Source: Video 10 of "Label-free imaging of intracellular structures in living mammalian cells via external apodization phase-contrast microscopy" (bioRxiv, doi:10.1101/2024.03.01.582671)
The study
The authors use external apodization phase-contrast (ExAPC) microscopy, which turns phase shifts of light passing through the cell into image contrast with reduced halos, to film several kinds of intracellular structure in living cultured mammalian cells.

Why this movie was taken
It is part of the study of spontaneous mitochondrial dynamics, without drugs or genetic induction. Living human hepatocellular carcinoma Hep3B cells were filmed at 37°C in 5% CO2 with a 100x, 1.49 NA oil objective. Single greyscale panel, a small region of a cell; no fluorescent marker, so grey level reflects phase contrast, and all structures that shift phase can appear, not only mitochondria. No label in the first or last frame identifies individual structures. The legend gives one image per second; the printed clock (h:mm:ss.ms) runs from 0:00:00.000 to 0:15:59.988. Only about half of the 961 frames are distinct, so the effective interval may be nearer 2 s. Scale bar 1 µm.

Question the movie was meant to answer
How do the shape, length, number, position and contacts of mitochondria change over time, if at all, and where along them and when?

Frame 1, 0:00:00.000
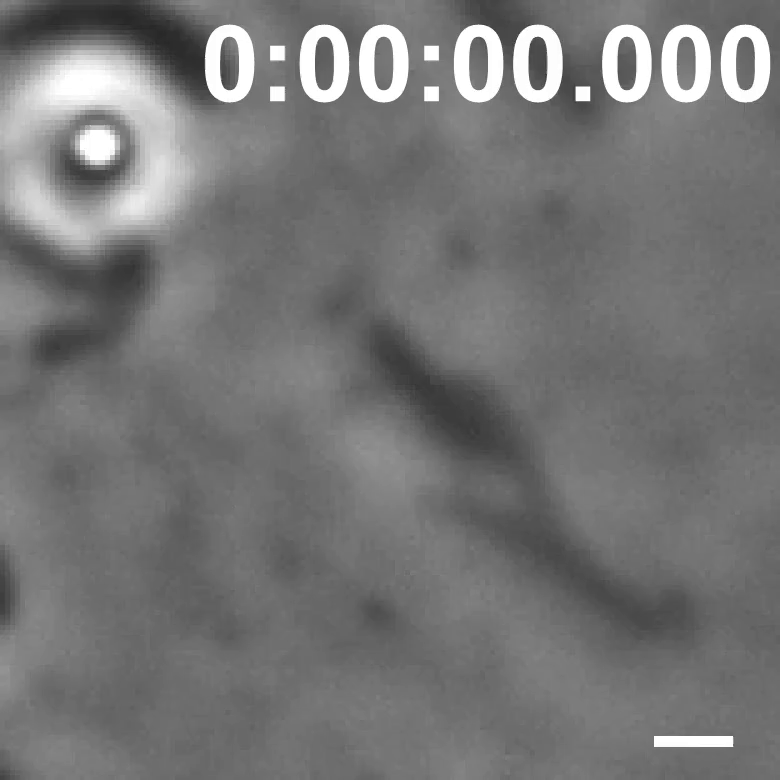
Mitochondria in this Hep3B liver carcinoma cell can move along cytoskeletal tracks, usually microtubules, and remodel as they go. In other mammalian cells, Drp1 constricts and cuts them, often where ER tubules cross, while mitofusins and OPA1 fuse their outer and inner membranes. The balance sets their length and number and lets them share contents. This movie asks how much of that happens spontaneously, without drugs or induction, and where along each organelle. Contrast comes from phase shift, so dense mitochondria appear dark, but identity must be judged from shape and behaviour.

At the start, the most convincing mitochondrion is a slender thread about 5 µm long. It is thick along one half, thins near the middle, and continues as a narrower arm with a bent tip. A short spur meets it near the thin zone, so this may be one branched mitochondrion or two lying end over side; a single image cannot separate fusion from overlap, or show whether the thinning is a future fission site. A shorter, hooked body, probably another mitochondrion, lies against a round, strongly refractile body, plausibly a lipid droplet, whose halo obscures any true contact. Faint dots in the surrounding cytoplasm could be small vesicles.

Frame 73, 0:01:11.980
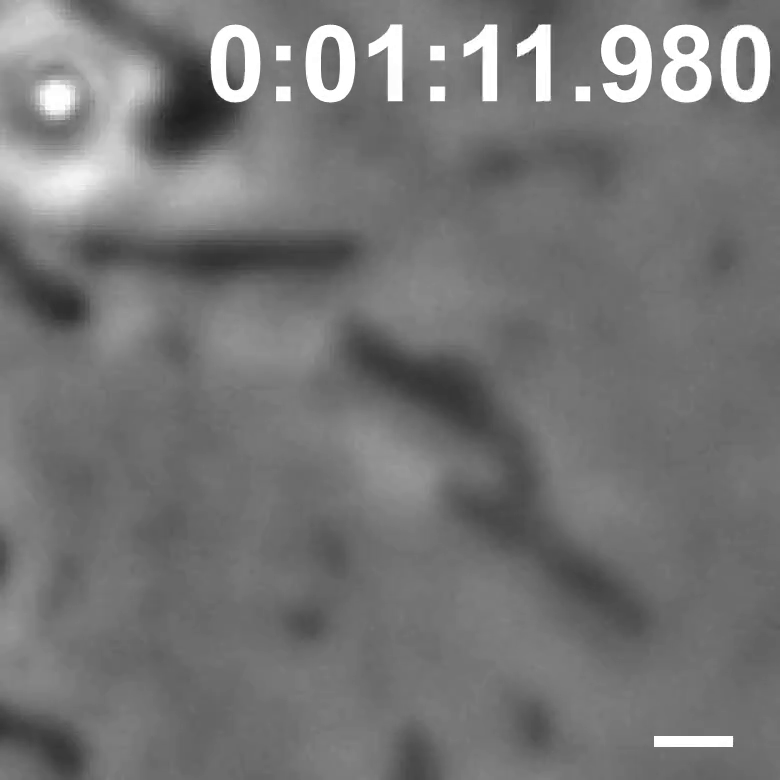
A probable mitochondrion is extending along a straight path from beside the presumed lipid droplet. Its leading tip emerges at about 48 s and advances roughly 0.1 µm/s, reaching the upper end of the central thread without visibly joining it. Its rear stays near the droplet, so about 3.4 µm is now exposed. Kinesin pulling along a microtubule is a likely cause (in other cells KIF5B draws out thin mitochondrial tubules, PMC7478960), but the tubule could be stretching or sliding out of the droplet's halo. The earlier hooked body straightens by 0:12 and shrinks to a dot by 0:20. The dot lies against the tip of another mitochondrion below the droplet from about 0:26 and is not distinct after 0:40, so it may have retracted, tilted out of focus or merged with that tip; its link to the new rod is unclear.

The central thread carries a short side projection on its thick half from about 36 s to 1:04, now reduced to a bump: a transient tubule or a passing vesicle. Its thin zone bends but does not break, and the spur stays attached, which favours a real junction over chance overlap. The bent tip noted earlier was probably a neighbouring vesicle, since a separate dot lay beside a straight end by 24 s.

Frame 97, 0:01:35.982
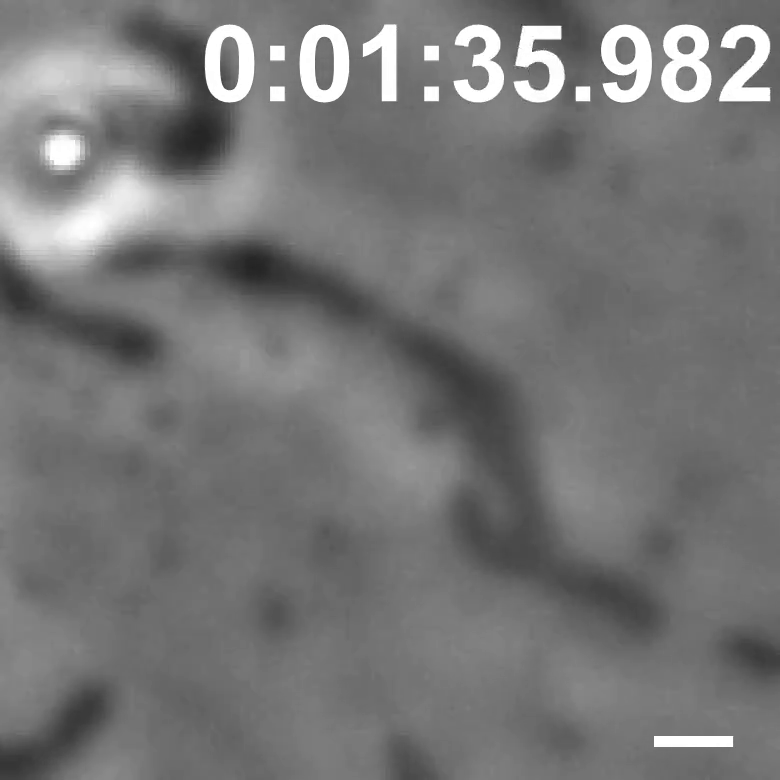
Two mitochondria are now joined end to end, probably by fusion. The rod beside the presumed lipid droplet bends its leading tip down to the central thread's upper end within about 8 s. The ends lie close, with a narrow gap, until about 1:32; by 1:36 they form one continuous profile roughly 9 µm long. Mitofusins would tether and fuse the outer membranes, then OPA1 the inner, but phase contrast cannot tell fusion from tight docking. Persistence or coordinated movement would help; shared contents cannot be seen here.

The rod also thickens at its bend while its rear thins, suggesting redistribution of its contents or a tilt in focus. In the thread, the formerly thin zone has broadened, arguing against imminent fission there, and the attached spur curls closer. Below the droplet, another mitochondrion extends about 1 µm, mostly after 1:24. The droplet shifts abruptly toward the rod after 1:32, so the rod's rear is again hard to read.

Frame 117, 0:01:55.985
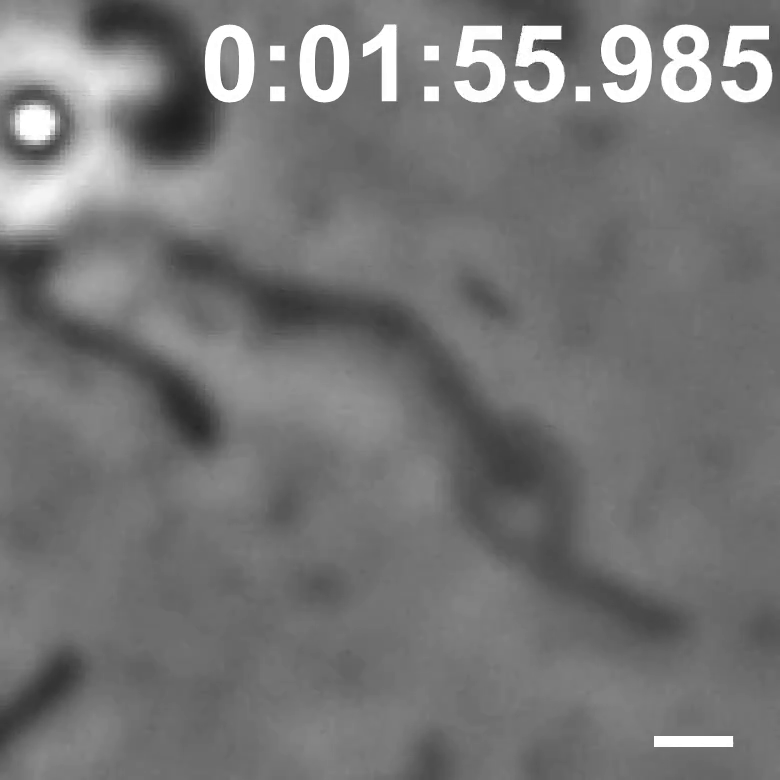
The joined mitochondrion keeps its end-to-end connection and now closes a loop along its length. Its two parts stay continuous for another 20 s while bending together, which strengthens the case for fusion over brief docking, though a tight tether remains possible. At about 1:40–1:44 the curled spur reaches back to the thick half, and by 1:56 the two strands enclose a rounded gap under 1 µm wide. Fusion of a branch with its parent could make this ring, but a spur lying against the tubule would look the same. The dense swelling at the rod's bend spreads out by 1:44, and a thick stretch is later visible farther along, so the contents may be redistributing, or the focus changing.

The lower mitochondrion pauses until about 1:40, then turns and extends about 1.3 µm, roughly 0.08 µm/s, consistent with motor pulling. Near the droplet, the rod's rear fades into a faint arc toward this mitochondrion's base: perhaps a thin bridging tubule, perhaps halo.

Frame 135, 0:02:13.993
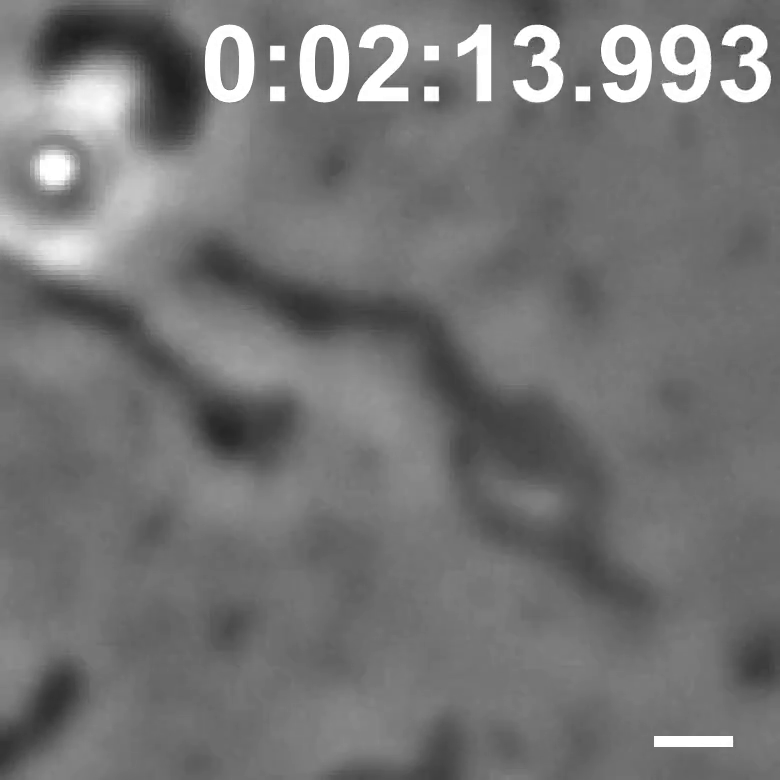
The joined mitochondrion keeps its end-to-end connection and its ring while the cytoplasm around it shifts. The ring's gap becomes hard to resolve around 2:04-2:08, then reopens by 2:14 as a slit nearly 1 µm long. The strands part in the middle but stay together at both ends, which favours a real loop over a spur lying alongside, though tethering is still possible. The far tip pulls back about 0.5 µm, perhaps as the organelle slackens or material shifts toward the loop.

Near the droplet, the rod's rear becomes a distinct blunt end. The faint arc toward the lower mitochondrion fades after 2:04 as the droplet moves about 0.6 µm toward it, so a thin bridge may have broken, but a moving halo explains it as well. The droplet's changing core suggests it also moved in depth.

The lower mitochondrion straightens into a thin shaft with a swollen tip. After 2:08 that tip sends a short hook toward the joined mitochondrion, probably motor-driven tubule extension along a new track; they do not touch.

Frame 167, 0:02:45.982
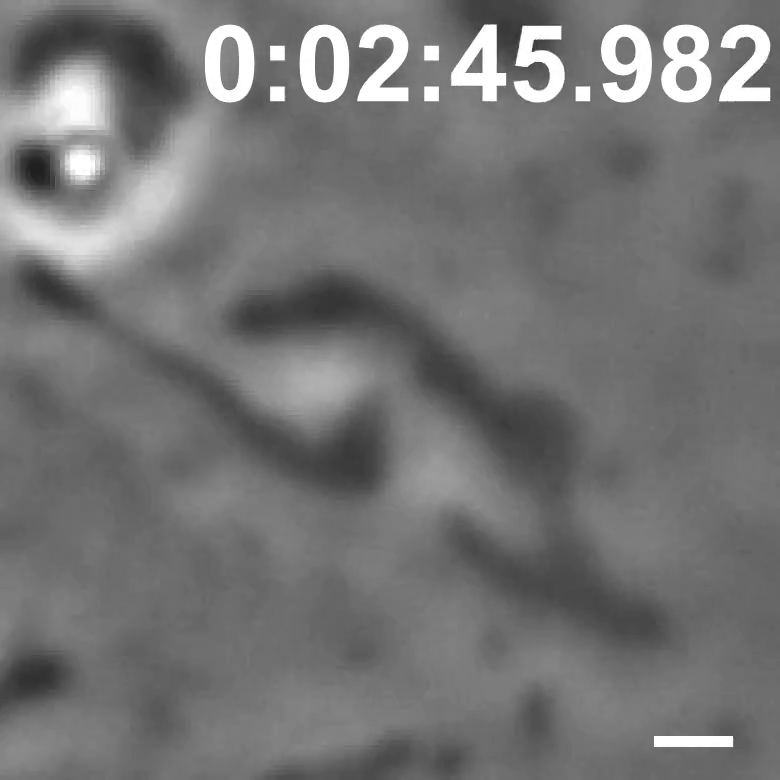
The joined mitochondrion opens its ring, returning to a branched form. The spur's strand draws out thin as the gap widens from about 2:20 and fades until 2:40; by 2:46 the spur ends freely, separated from the thick half, so the loop lasted about a minute. It opened where the spur had earlier reached across, which weakens my case for a fused loop: a tether could have let go, though the drawn-out strand also fits a fused tubule being cut. The remaining link to the far segment is now a narrow neck below the swelling, not broken. The end-to-end connection holds, and its kink relaxes into an arch as the rear moves nearly 1 µm from the droplet, perhaps releasing tension.

The lower mitochondrion advances its swollen tip about 1.6 µm, roughly 0.05 µm/s. A thick rear end becomes distinct by 2:36 and the shaft then thins, consistent with motor pulling at the front while the rear stays held. Its hook turns toward the joined mitochondrion but still does not touch it.

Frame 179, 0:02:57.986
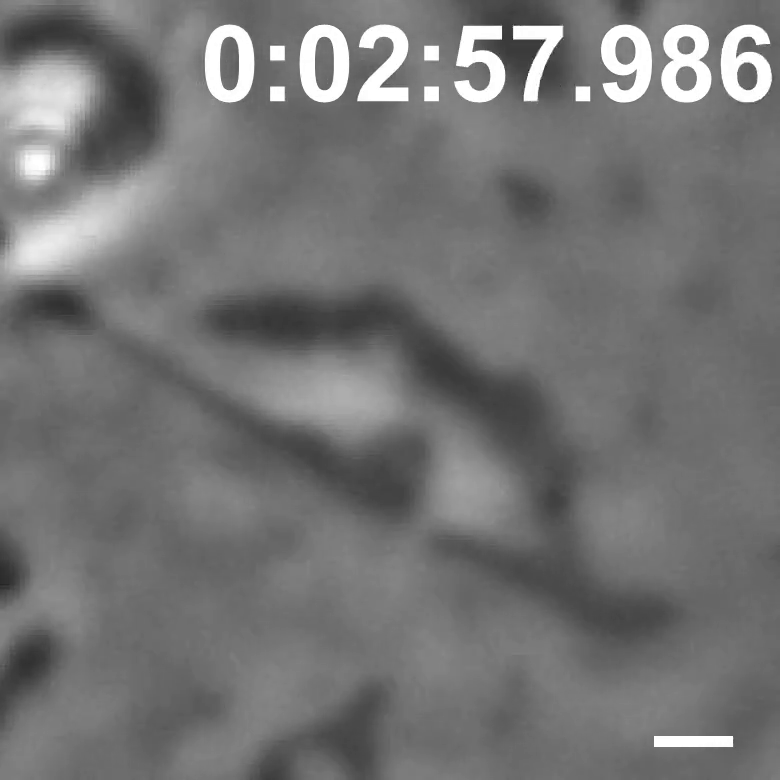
The lower mitochondrion keeps extending and nearly meets the joined one. Its swollen tip advances another 0.6 µm at about 0.05 µm/s, while its rear stays beside the droplet and the shaft lengthens, again fitting motor pulling at the front. The hook folds into a blunter tip, now only about 0.3 µm from the free spur. The spur has thinned and reaches slightly toward it, but a gap remains, so no fusion has occurred.

The joined mitochondrion stays unbroken. Its swelling flattens and its neck becomes thicker and beaded, suggesting contents moving toward the junction, so fission there looks less imminent. Its rear shifts 0.3-0.4 µm back toward the droplet and the arch sharpens into a kink, so the earlier relaxation was temporary.

A small dense body, probably a vesicle, skirts the droplet at up to 0.5 µm/s and is lost near the lower mitochondrion's rear after 2:52. The shaft fades beside it then recovers within 2 s, more likely halo than a cut.

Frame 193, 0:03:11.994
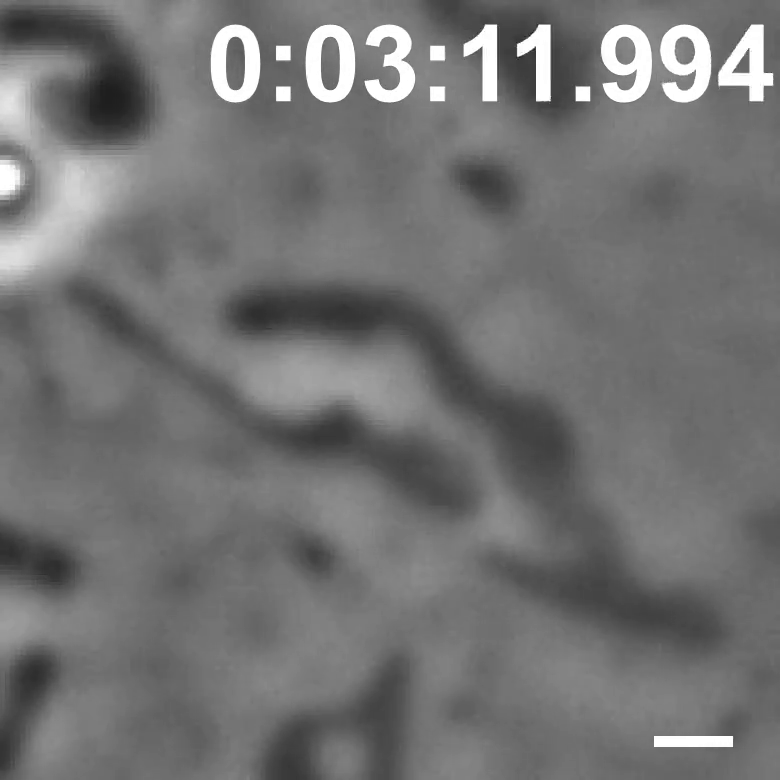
The lower mitochondrion loses the dense body at its rear while its front keeps advancing. At 3:00 this body tilts toward the droplet, still touching the shaft; by 3:04 a clear gap separates them, and by 3:08 the body has disappeared at the droplet's halo. Drp1-driven cutting of a small end fragment would look like this, but the body could be the vesicle lost here after 2:52, simply moving off again. Part of the thick rear I described may therefore not have been mitochondrial. The shaft now ends freely, so it no longer looks anchored there.

The front advances about 0.7 µm, near its earlier speed, and its compact swelling stretches into a bump followed by an elongated tip, as a motor pulling the front might produce.

The joined mitochondrion slides the same way without breaking, its far tip moving about 0.6 µm and its rear about 0.3 µm. Its spur retreats with it, so the gap persists without fusion. Its kink rounds off and the swelling above the neck re-forms by 3:08, so the earlier flattening was temporary.

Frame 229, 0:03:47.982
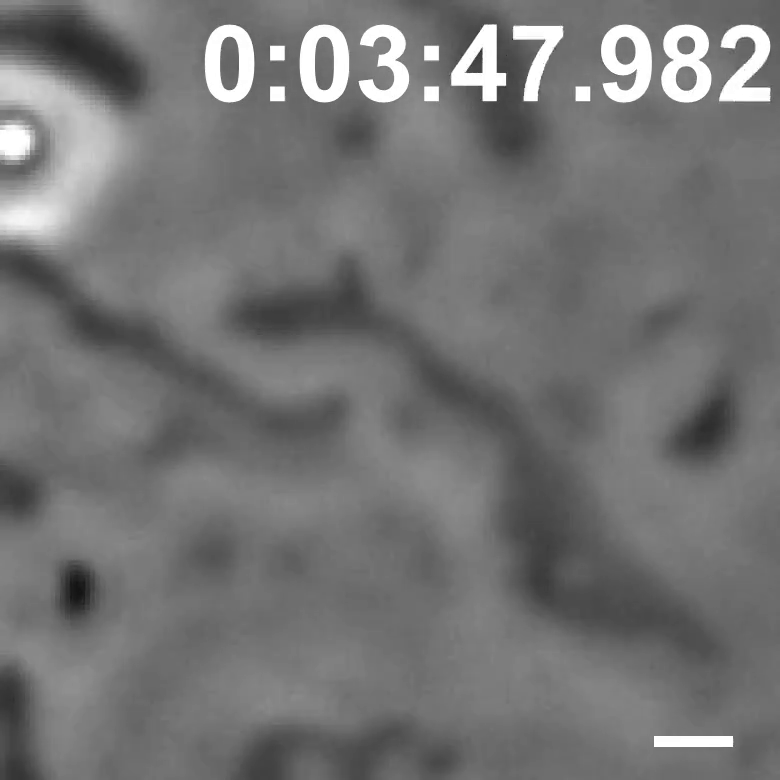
The lower mitochondrion reverses direction and makes a brief contact with the joined one. Its front retreats about 2 µm, roughly 0.05 µm/s, while its rear slides past the droplet, so most of the organelle travels backward. Dynein winning over kinesin could do this, as could release of tension.

From about 3:30 to 3:40 its shaft bends toward the joined mitochondrion's rear end, which dips to meet it. The two then look continuous, while a narrow gap seems to isolate the lower one's front piece. By 3:42 the rear is free and the shaft and front look continuous again. This apparent swap of partners for about 10 s fits transient docking, or a kiss-and-run fusion, with the front held by an unresolved thin link; real fission and refusion is possible but unproven.

The joined mitochondrion stays unbroken. Its spur is no longer distinct by 3:48, folded or withdrawn into a broadened junction around a small pale gap, perhaps a re-forming loop. A bulge on its swelling at 3:24 is followed by a separate dot, either a budded vesicle or a passing one.

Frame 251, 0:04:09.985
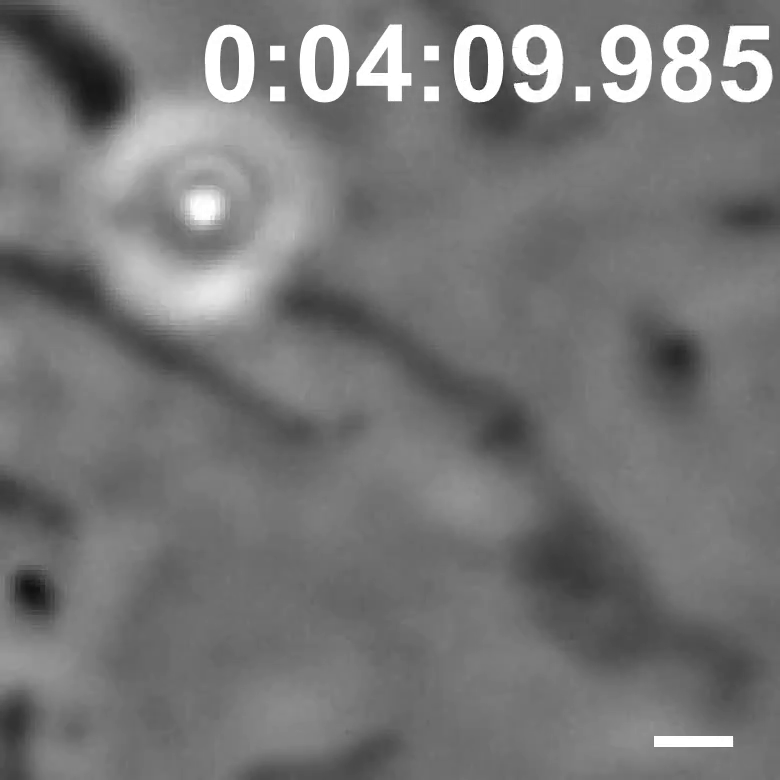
The droplet moves in two bursts along the lower mitochondrion. It covers about 0.9 µm at 4:00-4:04 and 0.8 µm at 4:06-4:10, with little movement between, consistent with motor-driven transport or cytoplasmic pulling. Its changing core suggests it also shifts in depth. The lower mitochondrion seems cut short beside it at 4:00, but its shaft is visible past the droplet by 4:04, so the halo probably hid it. Its front stops retreating and straightens, losing its hook by 3:56 before a thinner one returns, perhaps tubule extension or a passing vesicle.

The joined mitochondrion slides roughly 0.5 µm away from the droplet side without breaking. Its rear arm slims and loses the upward projection by 4:00. A dense bead forms in that arm, followed by a thinner neck before the swelling: a candidate fission site, though contents gathering into beads could look the same. The swelling reaches toward a nearby dot until about 4:00, then withdraws, possibly the spur briefly re-extending; a re-forming loop remains unproven.

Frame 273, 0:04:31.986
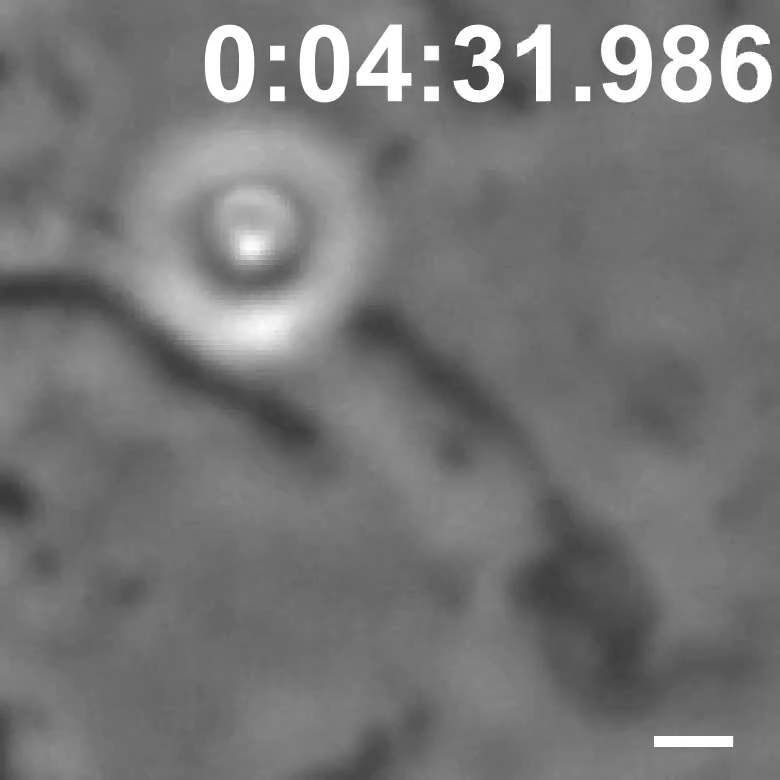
The joined mitochondrion stays in one piece near the bead while the bead parts from it, so my suggested fission site did not divide. The bead drifts to the arm's side after 4:20, and by 4:32 it lies apart from a smooth, straightened arm. It was probably a vesicle lying alongside, though a budded fragment remains possible. The swelling beyond it now shows a dark rim around a pale centre about 1.5 µm long, which strengthens the case for a re-formed loop. A dense spot at the far tip, present at 4:14-4:24, is lost by 4:28 and the arm there fades. A nearby vesicle dims simultaneously, so a focus change explains this better than fission.

The lower mitochondrion absorbs its hook into a knob by 4:20-4:24, then a thick, blunt end, with little net advance, suggesting the tubule withdrew. The droplet backs up about 0.5 µm by 4:20, then moves about 1 µm forward; the shaft bends around it, perhaps pushed aside or sharing its tracks.

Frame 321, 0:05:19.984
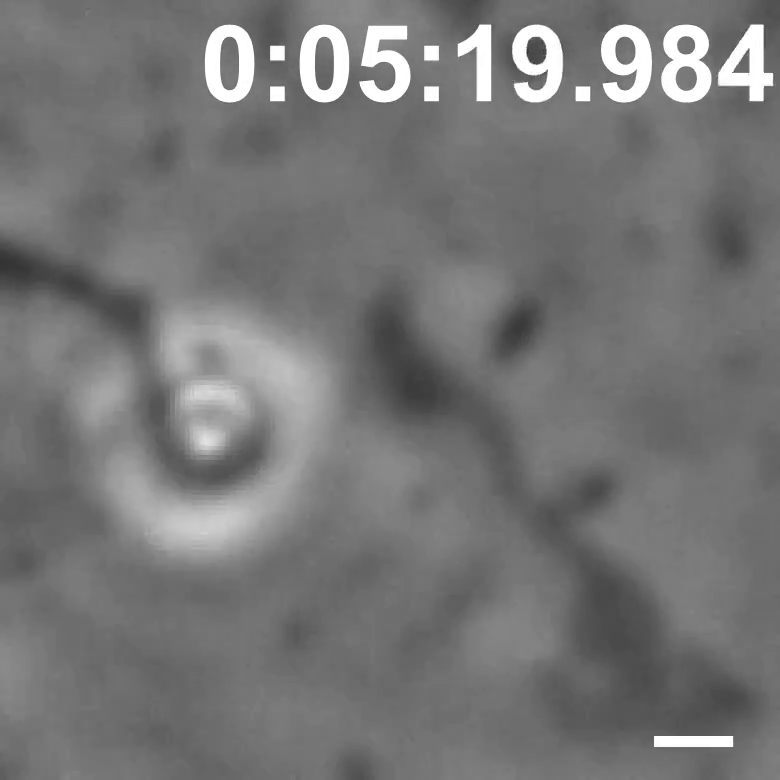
The lower mitochondrion retreats again, its tip withdrawing about 1.5-1.7 µm from 4:32 to 5:12, near 0.04 µm/s, much like its earlier reversal. Dynein pulling or relaxing tension could explain that slow pace, though the droplet's halo blurs the tip. The droplet moves about 0.6 µm by 4:40 and nearly stops for half a minute. It then covers about 1.9 µm after 5:12, more than 1 µm of it within 2 s, a stop-and-go pattern that fits motor transport or sudden release of tension. By 5:20 the shaft bends sharply at its side, suggesting that the droplet pushes it or is tethered to it; a true contact cannot be resolved, and the tip is hidden.

The joined mitochondrion stays unbroken as its swelling slides outward about 0.7 µm by 5:04 and the arm behind it stretches thin, as pulling from the far side would do. A bead lying on the arm at 4:56 is gone by 5:04 without a cut, supporting a passing vesicle. By 5:20 the rear arm has a thick bulge, probably redistributed contents, and the swelling looks mostly filled, with only a small pale gap, so the re-formed loop has closed down or tilted.

